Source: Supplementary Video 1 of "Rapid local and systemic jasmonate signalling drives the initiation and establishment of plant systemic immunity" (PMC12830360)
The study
The authors use a luciferase reporter in living Arabidopsis thaliana to follow whole-plant immune signalling after one leaf meets a pathogen effector that the plant's resistance proteins recognise.

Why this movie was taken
It compares different effectors. Whole JISS1::LUC rosettes (JISS1 promoter plus the first 84 codons fused to luciferase) were sprayed with luciferin and imaged in a dark box with a CCD camera (10 min photon counts per image in the methods). Leaves were infiltrated with Pseudomonas syringae DC3000 (DC). Printed labels: DChrp top left (hrpA mutant lacking type III secretion, control), DCavrRpt2 top right, DCavrRps4 bottom left, DCavrRpm1 bottom right. The caption gives a different, inconsistent layout; the printed labels are used here. White asterisks mark infiltrated leaves. Colour is false, coding luminescence intensity (dark blue low, yellow-white high). A 'v' moves along a printed 02-22 h axis, presumably hours post-infiltration. No scale bar.

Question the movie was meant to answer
Where and when, if at all, does reporter light change in each plant, and does this differ between strains?

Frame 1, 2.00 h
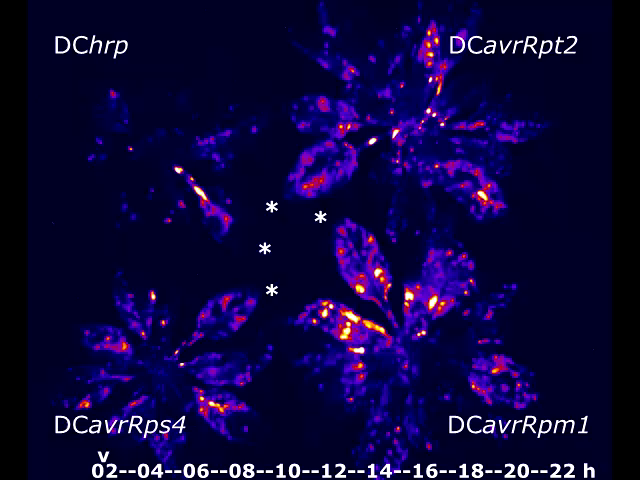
Each Arabidopsis rosette is a set of leaves linked by petiole and stem vasculature, so a leaf that detects a pathogen can alert the others. *Pseudomonas* injects effectors into leaf cells through its type III secretion system. From other work, RPS2 and RPM1 respond to AvrRpt2 and AvrRpm1 through disturbance of their shared guardee RIN4, whereas RRS1/RPS4 detect AvrRps4 and signal through EDS1. The hrpA mutant delivers no effectors, so its host should mount mainly pattern-triggered immunity. The test is whether recognition switches on JISS1::LUC, in which leaves, and how soon for each receptor. Luciferase loses activity as it turns over luciferin, so sustained light mostly reflects recent reporter synthesis.

At 2 h no strain-specific systemic pattern is evident. All four plants emit patchy light, in infiltrated leaves (those pointing at the asterisks) and untreated ones alike. The DCavrRpm1 rosette is strongest, with foci at leaf bases and along a midrib of an untreated leaf; the DChrp rosette is dim except for the petiole and midrib of its infiltrated leaf. This is probably basal expression, a handling response or a flash from luciferase stored before spraying, and uneven luciferin uptake could add patchiness. Without a pre-infiltration frame, early induction cannot be excluded.

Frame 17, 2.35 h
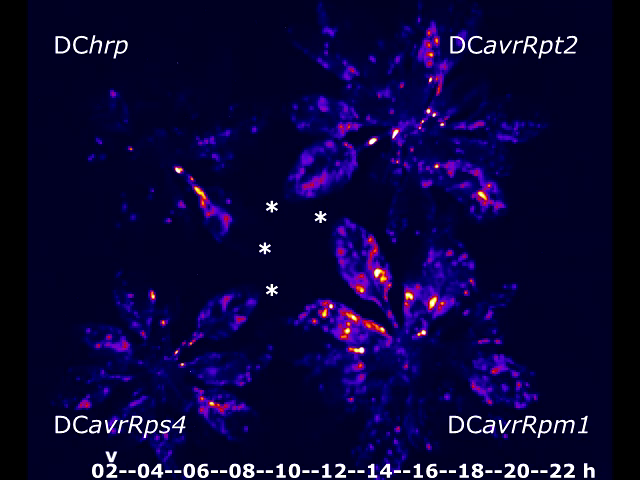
All four rosettes are losing luminescence, so cells are using up or inactivating luciferase faster than they replace it. Diffuse light falls in infiltrated and untreated blades alike, most clearly in the DCavrRps4 and DCavrRpm1 plants, while the brightest foci stay in place. Because the DChrp plant, which receives no effectors, fades too, the decline is not a consequence of effector recognition. It favours the earlier idea of a flash from luciferase stored before spraying, though falling luciferin supply or a waning handling response would look similar.

The fading is uneven within the DCavrRpm1 infiltrated leaf: a basal focus on one side of the blade dims, whereas a vein-like strand leading to the other focus holds its signal and perhaps brightens slightly. That could be early promoter activity near the vasculature, as RPM1 often acts quickly in other work, but the gain is too small to call induction. No untreated leaf shows a rise, so systemic reporter activation is not yet evident.

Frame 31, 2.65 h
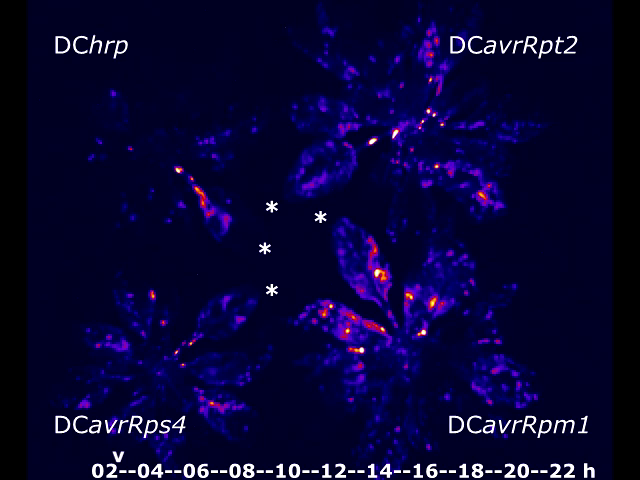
The residual light keeps decaying in all four rosettes, so luciferase loss still outpaces synthesis and no strain has yet produced a clear rise in JISS1 reporter output. The decline is gradual and shared by infiltrated and untreated leaves. The petiole-midrib strand of the effector-free DChrp leaf dims as well, which again fits an initial flash running down.

The DCavrRpm1 infiltrated leaf departs slightly from this pattern. Its scattered blade spots and one basal focus fade, leaving a faint, more even glow, while the vein-like strand and the other basal focus largely persist. The midrib of the neighbouring untreated leaf loses more. Some cells in the infiltrated blade may therefore be starting to replace luciferase after RPM1 activation, but a larger enzyme store or better luciferin access would also slow the loss. The strand shows no sustained gain, so the slight brightening suggested earlier is not supported. The brightest petiole foci in the DCavrRpt2 plant persist, though display saturation could hide their decay.

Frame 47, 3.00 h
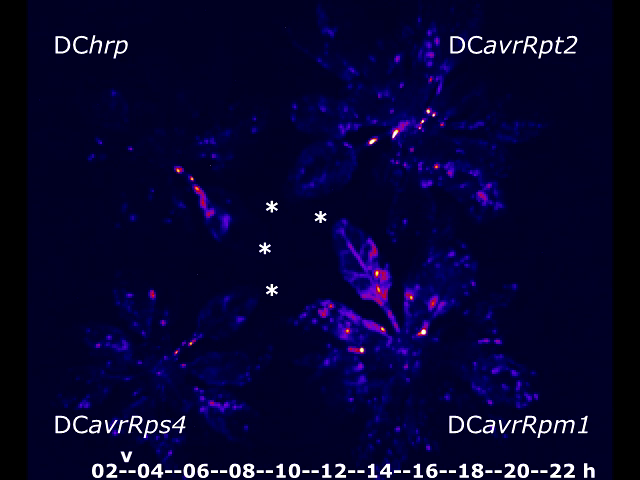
The DCavrRpm1 infiltrated leaf has begun making luciferase faster than it loses it, the first convincing rise in JISS1 reporter output. The midrib and branching side veins emerge faintly around 2.8 h and are clear by 3.0 h, with gains at the blade base and along the petiole. RPM1 activation is the likely trigger, because every other infiltrated blade, including the effector-free DChrp leaf, keeps fading. Cells in or beside the veins probably respond most strongly, although better luciferin access there could exaggerate the pattern.

The older strand along one side of this leaf dims while the veins brighten, so it was probably residual signal and not the early promoter activity I suggested. Petiole light could mean that a signal is leaving the leaf, but it shows only where the reporter is active. Untreated DCavrRpm1 leaves still decline, so there is no systemic response yet. In the DCavrRpt2 plant, a small patch beside a bright petiole-base focus strengthens slightly, too little to call induction.

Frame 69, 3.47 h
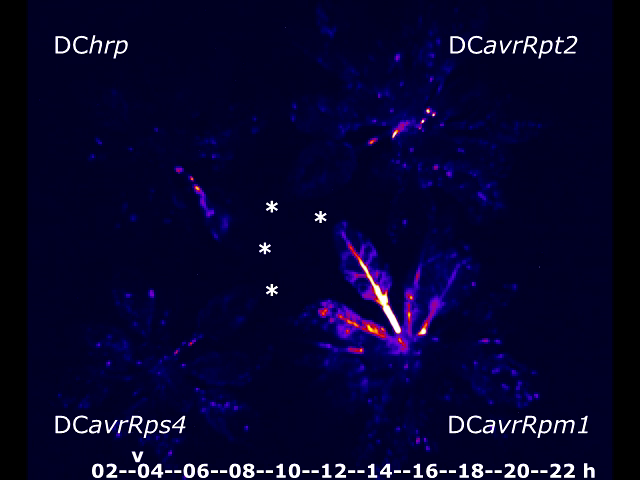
The DCavrRpm1 plant has now switched on JISS1 beyond the infiltrated leaf, the first systemic response in this movie. Reporter output surges in the petiole and lower midrib from about 3.2 h and saturates the display there, while the blade and side veins gain far less. Midribs of at least two untreated neighbours appear faintly by 3.4 h; by 3.5 h three neighbours and the rosette centre are clearly active, but leaves on the far side are not.

This order, petiole then nearby midribs, suggests a signal leaving through the vasculature and activating the promoter in cells in or beside veins. Its unequal reach may reflect which leaves share vascular connections. Because luciferase must first be transcribed and translated, the signal probably arrived before the light. An electrical or calcium wave, or a mobile chemical, could carry it; the reporter cannot distinguish these. The other three plants keep fading, so shared handling or luciferin supply cannot explain the surge; the slight DCavrRpt2 gain noted earlier has not developed.

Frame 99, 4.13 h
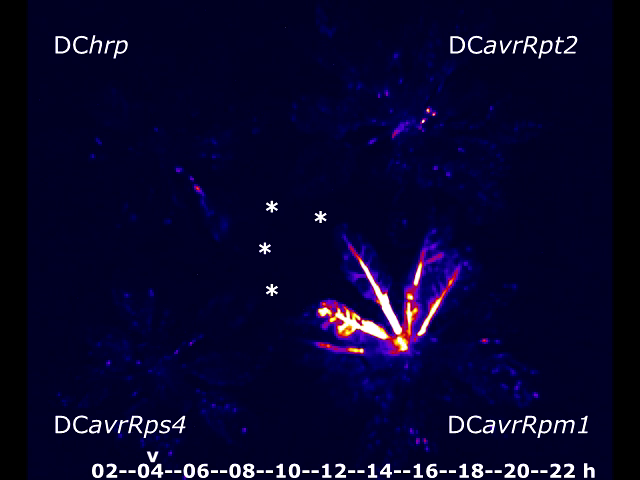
The DCavrRpm1 plant is amplifying its systemic response while the infiltrated blade begins to fall behind. In three untreated neighbours, the midribs climb to display saturation over much of their length and side veins emerge, most strikingly in one leaf. A fourth shows a smaller midrib gain, and the rosette centre strengthens late. Leaves on the far side still show no clear vein response, supporting the idea that vascular connections limit its reach. In one neighbour the bright zone extends from base toward tip, but another was already active near its tip, so there is no clean travelling front.

The infiltrated leaf's blade and side veins dim, although its petiole and midrib remain saturated. Its local activation may be transient, or blade cells may be losing expression capacity as a hypersensitive response starts; this light cannot reveal cell death, and luciferin depletion could contribute. The other three plants keep fading, so neither AvrRpt2 nor AvrRps4 has produced a comparable response by 4.1 h.

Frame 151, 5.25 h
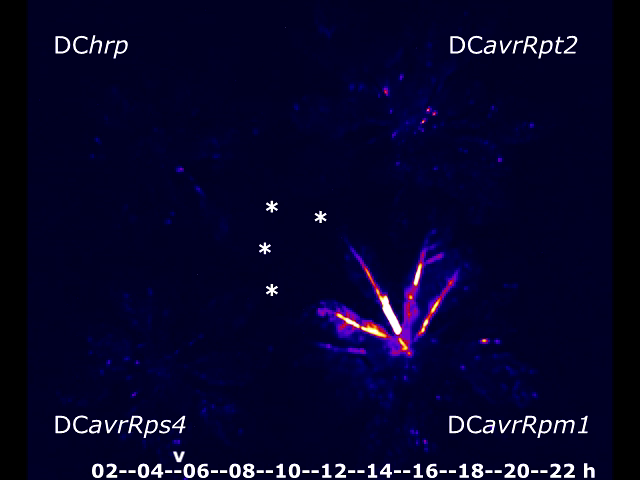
The DCavrRpm1 plant has passed the peak of its systemic response: JISS1 output now falls in the leaves that had switched it on. Vein light still rises slightly in the two neighbours farther round the rosette until about 4.5 h, while the weakly responding fourth leaf is already fading. The strongly branched neighbour then loses its side veins before its midrib, and the rosette centre dims, with loss quickening after about 4.9 h. This staggered decline fits a transient pulse of promoter activity, with old luciferase lost as synthesis slows. Local luciferin depletion could contribute.

The infiltrated leaf's petiole and lower midrib stay saturated while its distal midrib fades, so cells there probably keep expressing the reporter or hold a larger enzyme store; saturation may hide some decline. No far-side vein network has lit up. One far-side spot brightens, but so do isolated spots in the DCavrRpt2 plant, so I would not call it systemic spread. The DChrp and DCavrRps4 plants remain dim.

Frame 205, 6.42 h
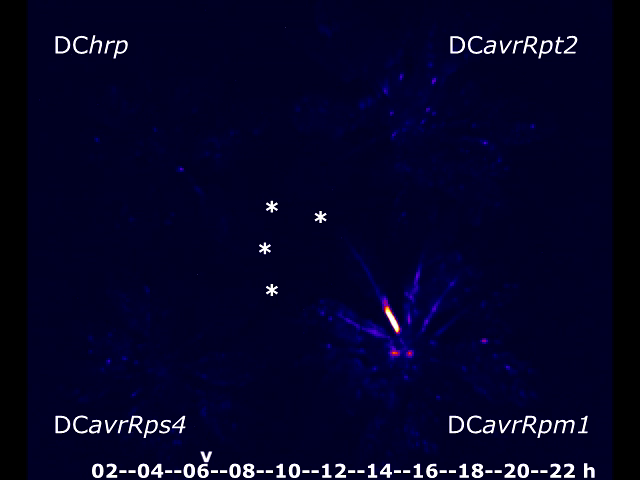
The DCavrRpm1 plant is shutting down its systemic JISS1 response, so the promoter activity looks like a pulse lasting a few hours. All the responding neighbours fade together from about 5.3 h, and by 6.4 h only faint midribs remain. Luciferase made earlier is probably being lost with little replacement, which could reflect a brief incoming signal or active repression of the promoter.

The infiltrated leaf's petiole and lower midrib remain saturated, but this zone shortens and narrows, so output is falling there too, from a higher peak or with longer synthesis. The link between petiole and rosette centre disappears, while one of two foci at the centre strengthens between 6.2 and 6.4 h. Some cells there may still be expressing the reporter, which argues against luciferin exhaustion across the whole plant, though not local depletion.

The far-side spot also fades, supporting the view that it was not systemic spread. The DCavrRpt2 plant's brightest foci dim, and its scattered small gains form no vein pattern. DChrp and DCavrRps4 show no response.

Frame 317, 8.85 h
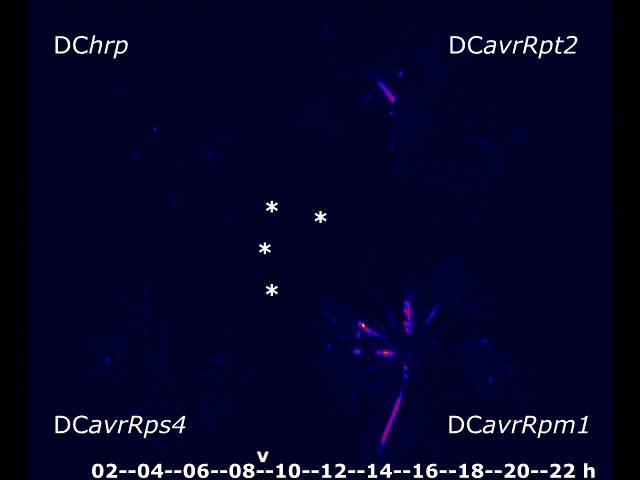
The DCavrRpm1 plant enters a second, patchier phase of JISS1 activity, now mostly in the petioles and lower midribs of untreated leaves. As the infiltrated petiole falls from saturation to near background, a petiole next to it, roughly in line with the base of a neighbour that responded earlier, lights from about 6.5 h and stays near display saturation from 7.0 to 8.0 h. A far-side leaf follows from about 7.3 h, brightest at 8.2-8.4 h. The petiole of the strongly branched neighbour relights from about 7.6 h and peaks last, at 8.7-8.9 h. This corrects my view of a single pulse confined by vascular connections: the far side can respond, but late.

The staggering suggests slower secondary signalling or leaf-specific timing, and fresh light argues against general luciferin exhaustion. One central focus brightens, then dims as light extends outward along what is probably a petiole; leaf movement could contribute.

In the DCavrRpt2 plant, an apparently untreated petiole switches on from about 7.0 h, without a preceding vein surge in the infiltrated leaf. This could be a weaker, delayed RPS2 response, but one petiole does not establish that. DChrp and DCavrRps4 remain dim.

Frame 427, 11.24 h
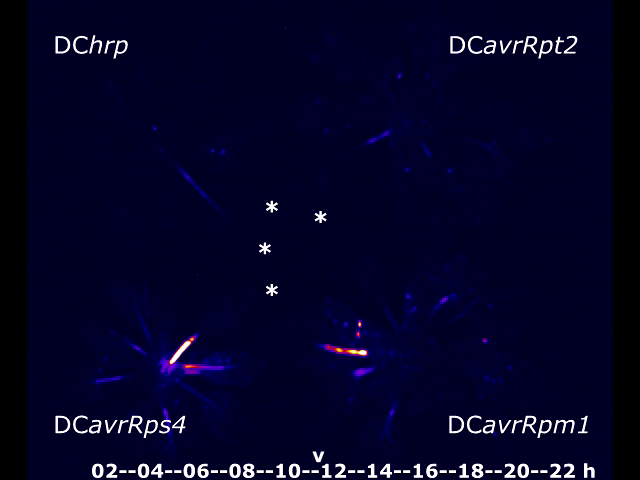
The DCavrRps4 plant now mounts its own response, hours after the DCavrRpm1 plant. Petioles of several untreated leaves glimmer first, from about 9.1 h, and most fade after 10 h. The infiltrated petiole, which aligns with an asterisk, follows from about 9.6 h, climbs and saturates by 10.8 h. The rosette centre and a neighbour's petiole then surge, so the strong light does follow the infiltrated petiole, though the earliest weak light does not. This onset is early for AvrRps4: in other work its hypersensitive response comes slightly later than that to AvrRpt2 (PMC4699783), and in the study's biophoton movie AvrRps4 leaves emit only from about 14-15 h. The printed label of this plant is therefore open to doubt.

The DChrp infiltrated leaf gains a faint petiole-midrib line from about 9.8 h, strongest near 10.8 h, and the DCavrRpt2 infiltrated petiole glows weakly over nearly the same time. Late petiole activity thus needs no effectors, and infiltrated leaves may share a slow response to bacteria, handling or time of day; only in the DCavrRps4 plant does it escalate.

In the DCavrRpm1 plant, older petiole signals decline, but the leaf that responded most weakly in the first pulse surges from about 10.5 h. This suggests renewed local expression, although leaf movement could be exposing a hidden petiole.

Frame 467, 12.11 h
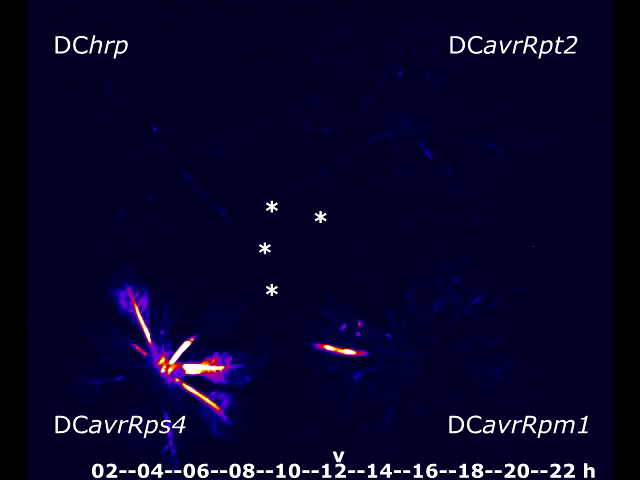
The DCavrRps4 plant is now amplifying a full systemic JISS1 response, resembling the DCavrRpm1 response at 3-4 h but about eight hours later. The first neighbouring leaf saturates along its midrib by about 11.5 h, and two leaves in other directions then climb from faint midribs to near saturation by 12.1 h. Their midribs brighten along much of their length together, with no clear travelling front. Side veins and surrounding blade tissue follow in all three, while the rosette centre resolves into several bright foci, probably young petioles or vascular junctions.

Two receptor pathways producing similar patterns suggests they converge on a shared systemic programme, with recognition setting its timing. Reach is again selective: a small petiole gains modestly and one leaf fades. The infiltrated leaf shows saturated petiole light but no comparable blade network.

The DChrp line fades without spreading, so this amplification is not seen without effectors. The DCavrRpt2 plant dims, and the DCavrRpm1 plant keeps only its one bright leaf and weak foci nearby.

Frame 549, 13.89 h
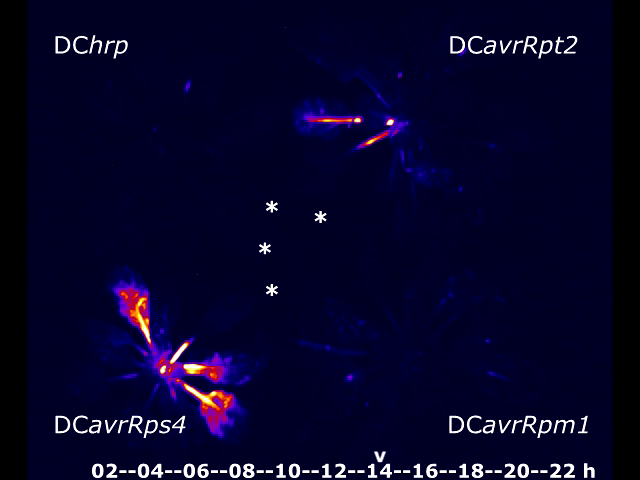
The DCavrRpt2 plant now launches its own systemic JISS1 response, the latest of the three effector plants. The infiltrated petiole, which glowed weakly at 10-11 h and then faded, brightens again from about 13.1 h alongside a focus at the rosette centre. A neighbour's midrib is clear by 13.6 h and near saturation by 13.9 h, as other leaves gain faint vein light. If the labels hold, RPM1 and RPS2 share RIN4 yet differ by about ten hours. Slow RIN4 cleavage is a poor explanation, since AvrRpt2 clears RIN4 by about 6 h in other work (PMC3412798). The order is also unexpected, because the hypersensitive response to AvrRpt2 normally precedes that to AvrRps4 (PMC4699783); the study's biophoton movie shows it from about 10 h against 14-15 h. The labels of these two plants may be exchanged, and there is only one plant per strain.

In the DCavrRps4 plant, expression expands from midribs into side veins and blade tissue. The leaves are out of step: one blade declines after about 13 h while another has only levelled off at 13.6-13.9 h, and several central foci dim.

The last bright DCavrRpm1 leaf decays to near background. DChrp shows only an isolated spot, with no vascular response.

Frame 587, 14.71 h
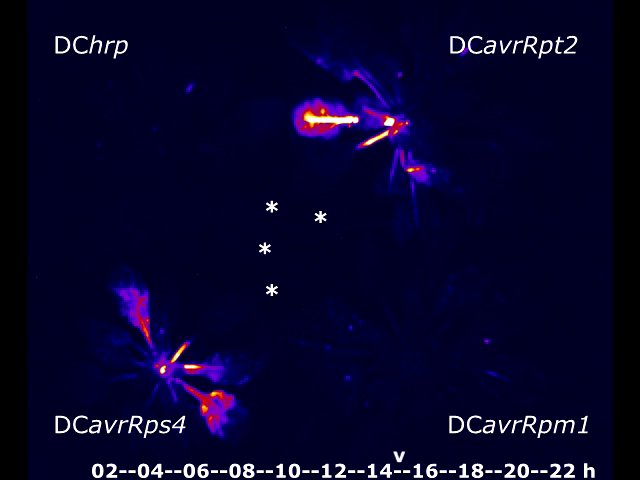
The DCavrRpt2 plant is amplifying a full systemic JISS1 response while the DCavrRps4 plant winds down. The DCavrRpt2 neighbour's midrib climbs without pause to saturation by 14.3-14.5 h, and its blade tissue then brightens steadily, repeating the midrib-then-blade order seen in the DCavrRps4 plant. The infiltrated petiole also saturates. Other petioles strengthen around the rosette, and a far-side leaf gains a focus near its blade base by 14.4 h while its petiole is weaker, so again there is no simple travelling front. All three effectors now appear to engage a similar leaf-to-leaf programme at different times.

In the DCavrRps4 plant, all three responding leaves decline, including the one that was holding its level. One loses midrib light before blade veins and another the reverse, so shutdown is probably set locally. Opposite trends in the two plants argue against a shared clock or dark-box effect on these strong responses. DChrp shows no vascular response, and DCavrRpm1 stays near background.

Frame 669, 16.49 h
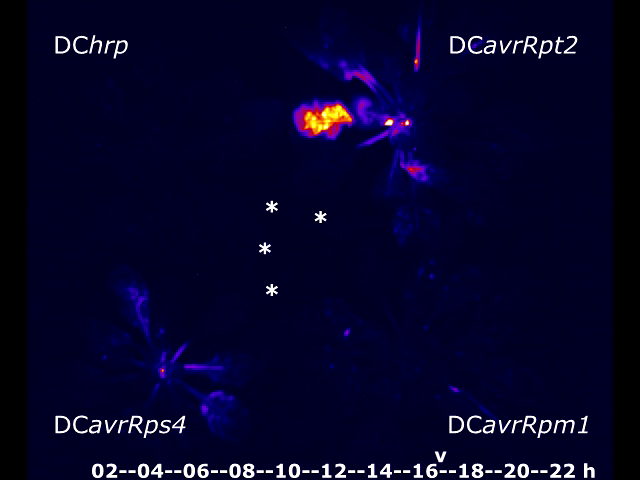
The DCavrRpt2 response moves from midrib to blade in its strongest neighbour while starting up elsewhere. Blade light fills in until about 15.8-16.0 h; the midrib then drops steeply, and by 16.5 h the blade outshines it and is itself dimming. Vein-associated cells therefore express JISS1 first and lose it faster, although saturation hides when their decline began. The later blade light need not be mesophyll: in the study's own JISS1-GFP imaging, expression sits mainly in the central vein and the epidermis. A signal leaving the veins may reach epidermal cells later, or those cells may simply respond more slowly. The infiltrated petiole fades well before this blade, so continued expression there is not needed to sustain the neighbour's light. A far-side leaf switches on along its midrib from about 15.4 h and is brightest toward its base by 16.5 h. This extends the staggered, leaf-specific timing seen after AvrRpm1.

The DCavrRps4 plant shuts down smoothly in all responding leaves and the infiltrated petiole, leaving mainly a weakening central focus, consistent with luciferase loss after synthesis falls. DCavrRpm1 gains only a faint streak and a few spots, too weak to call a renewed response, and DChrp stays dark.

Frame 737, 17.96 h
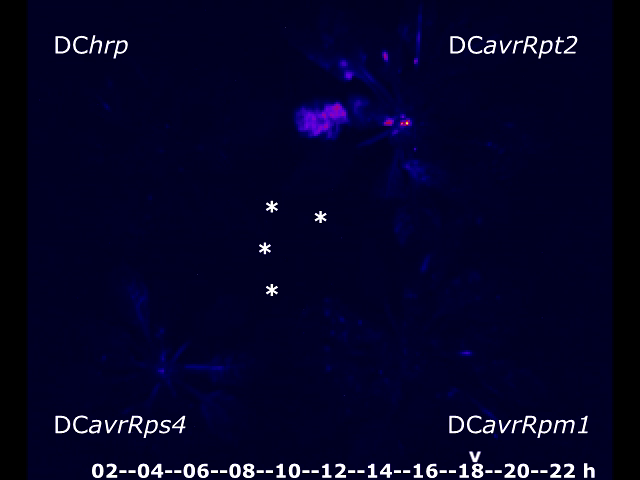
The DCavrRpt2 plant is now ending its systemic JISS1 response, so all three effector plants have shown a transient pulse lasting a few hours. The strongest neighbour's blade keeps dimming, toward its tip before the part nearest the petiole. This smooth loss fits old luciferase running down after synthesis slows, with the base perhaps expressing longer.

Shutdown is staggered like the onset: the late-starting far-side midrib is brightest near 16.7-17.1 h, then drops. One focus at the rosette centre stays bright as its neighbour dims. Persistent expression in young petioles or vascular junctions could explain this, and it argues against plant-wide luciferin exhaustion. A small new spot on the far side is too isolated to be renewed spread.

The DCavrRps4 plant sinks to near background. DCavrRpm1 swaps its earlier streak for another short one, but its faint scattered light does not grow overall, so this is no new response. DChrp stays at background.

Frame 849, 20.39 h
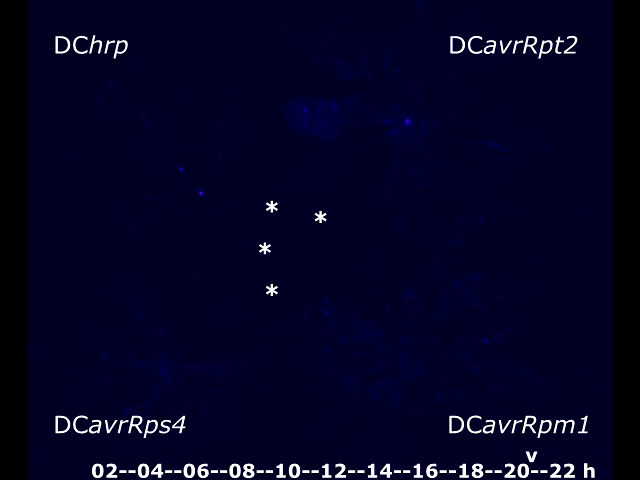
The DCavrRpt2 plant has all but finished its systemic JISS1 response, leaving all four rosettes close to background. Its strongest neighbour's blade loses most of its light by about 19.2 h, then fades slowly as a faint, even glow. That fits leftover luciferase running down with little new synthesis. The smaller foci on other leaves fade too, while one focus at the rosette centre weakens but outlasts them, so a few cells there probably kept expressing longest.

No leaf in the DCavrRps4 or DCavrRpm1 plant restarts a vein response, and the latter's short streak disappears by about 19.2 h. In the DChrp plant, two pinpoint spots rise slowly, one from about 18.1 h and the other from about 18.4 h. Both lie along the petiole-midrib line of the infiltrated leaf, the same line that glowed weakly near 10.8 h. A few cells along that vein are therefore probably expressing again, from late local stress, damage or contact with bacteria, but the line between them stays dark and no other leaf joins in. By this stage luciferin may be limiting, so darkness cannot prove that every promoter is off.

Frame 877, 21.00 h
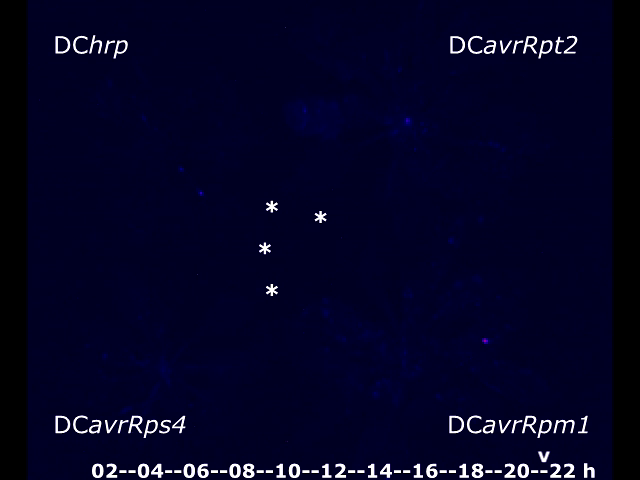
All four rosettes are now in the tail of the experiment, with luciferase still running down and no leaf restarting a vein response. The DCavrRpt2 neighbour's blade, the last broad patch of systemic light, sinks almost to background. The focus at that rosette's centre also weakens, so even the longest-expressing cells there are probably slowing synthesis.

The one clear gain is a single point in the DCavrRpm1 plant, on the side of the rosette away from the asterisks. It was barely visible at 20.4 h, rises from about 20.5 h and is the brightest spot remaining at 21.0 h. This is the same far-side spot that flared near 5.3 h, 9.8 h, 11 h, 13.4 h and 14.6 h, each time without a vein response around it. A few cells there probably switch JISS1 on repeatedly, perhaps at a damaged or stressed site, so this is not a third systemic phase. At least these cells still have luciferin, oxygen and ATP to make light, which argues against complete substrate exhaustion in this plant, although supply elsewhere could still be limiting.

